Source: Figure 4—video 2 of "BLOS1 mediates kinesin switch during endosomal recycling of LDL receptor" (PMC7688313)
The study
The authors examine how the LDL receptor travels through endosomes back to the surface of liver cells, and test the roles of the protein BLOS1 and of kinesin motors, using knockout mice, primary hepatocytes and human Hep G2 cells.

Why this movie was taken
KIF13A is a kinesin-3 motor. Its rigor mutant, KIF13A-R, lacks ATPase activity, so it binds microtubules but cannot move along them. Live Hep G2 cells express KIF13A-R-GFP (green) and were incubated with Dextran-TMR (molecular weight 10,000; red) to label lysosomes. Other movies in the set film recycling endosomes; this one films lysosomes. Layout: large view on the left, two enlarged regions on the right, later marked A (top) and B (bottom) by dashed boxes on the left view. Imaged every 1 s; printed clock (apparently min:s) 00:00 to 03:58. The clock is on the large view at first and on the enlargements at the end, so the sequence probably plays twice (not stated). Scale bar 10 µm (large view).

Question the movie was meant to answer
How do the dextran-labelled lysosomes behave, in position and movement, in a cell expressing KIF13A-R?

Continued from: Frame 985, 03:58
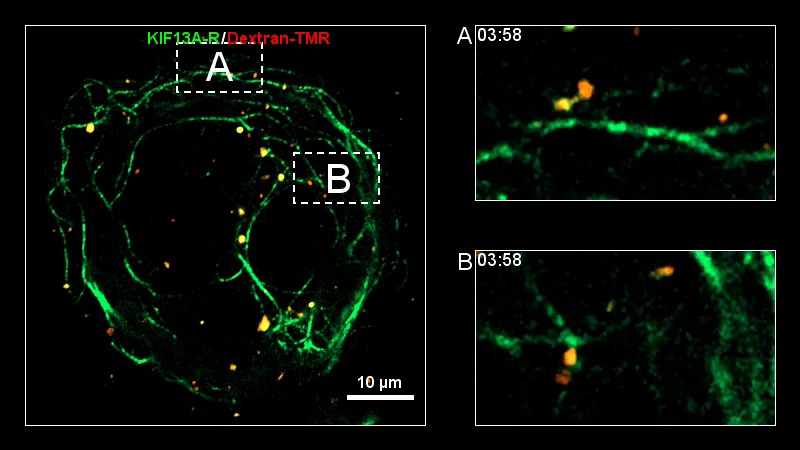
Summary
KIF13A-R, unable to step, marks a set of long, curving filaments in this Hep G2 cell, probably microtubules it coats, perhaps with some recycling-endosome membrane. The network keeps nearly the same layout from 00:00 to 03:58. Dextran-labelled lysosomes start and finish scattered, between the probable nuclei and out to the cell edge. The large ones mostly finish within about 1 µm of their starting places, although two near the lower margin drift 1–2 µm and come back.

Smaller lysosomes alternate pauses and reversals with short, motor-speed runs: about 2.5 µm along a coated filament and through its fork (01:13–01:18), 2.8 µm toward the right bundle (02:18–02:24), and about 4 µm outward at 0.9 µm/s after resting on that bundle (03:40–03:45). In A, a weak spot crawls about 2 µm along a coated filament (00:20–00:37), and later a joined pair repeatedly touches and leaves it. In B, two lysosomes dock, separate and dock again. Coated filaments therefore make reversible contacts with lysosomes. Opposing motors, uncoated tracks and elastic tethers could all contribute.

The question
The movie answers this largely. In this KIF13A-R-expressing cell, lysosomes remain dispersed, neither collapsed into one cluster nor driven to the edge (large view, 00:00 and 02:08). They still move: most large ones are confined, but small ones run 2–4 µm at about 0.4–0.9 µm/s, some on coated filaments. Rigor KIF13A therefore does not abolish lysosome transport, which fits other motors moving them. A rigor kinesin-1 at low expression likewise leaves lysosome speeds unchanged in U2OS cells (PMC9998657). This movie has no control cell, but large lysosomes in an untransfected cell from the same study are about as still (typically 0.2–0.25 µm over 30 s in both), so their confinement is probably normal. With one cell of each, a modest slowing or shift in position cannot be excluded.

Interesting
1. Joined lysosomes pivot and stretch without visible fusion, linked by a thin dextran-positive bridge (03:02, 03:58). This could be a tubule or partial fusion. I am confident of the association but unsure of the bridge. Super-resolution imaging with a lysosomal membrane marker, and photobleaching dextran in one partner, would test continuity.

2. Some lysosomes carry mixed KIF13A-R and dextran signal while others carry mainly dextran. In A's pair, the foot keeps mixed signal even off the filament (03:58), so overlap with that filament cannot explain it. It may have bound KIF13A-R, but the mixed signal is commoner on large, bright lysosomes, as bleed-through or autofluorescence would predict; confidence is low. Single-label controls and endogenous KIF13A staining would help.

3. The KIF13A-R filaments are bundled and persistent, perhaps because the mutant prefers stable tracks or stabilises them. Rigor kinesin-1 does both elsewhere: it binds stable microtubules, and at high expression bundles and acetylates them (PMC9998657). In this study's companion movie the filaments also carry RAB11A, so trapped recycling-endosome tubules may contribute. Persistence is clear; the cause is a guess. Tubulin, acetylated-tubulin and RAB11A labels, with nocodazole challenge at different expression levels, would help separate these.

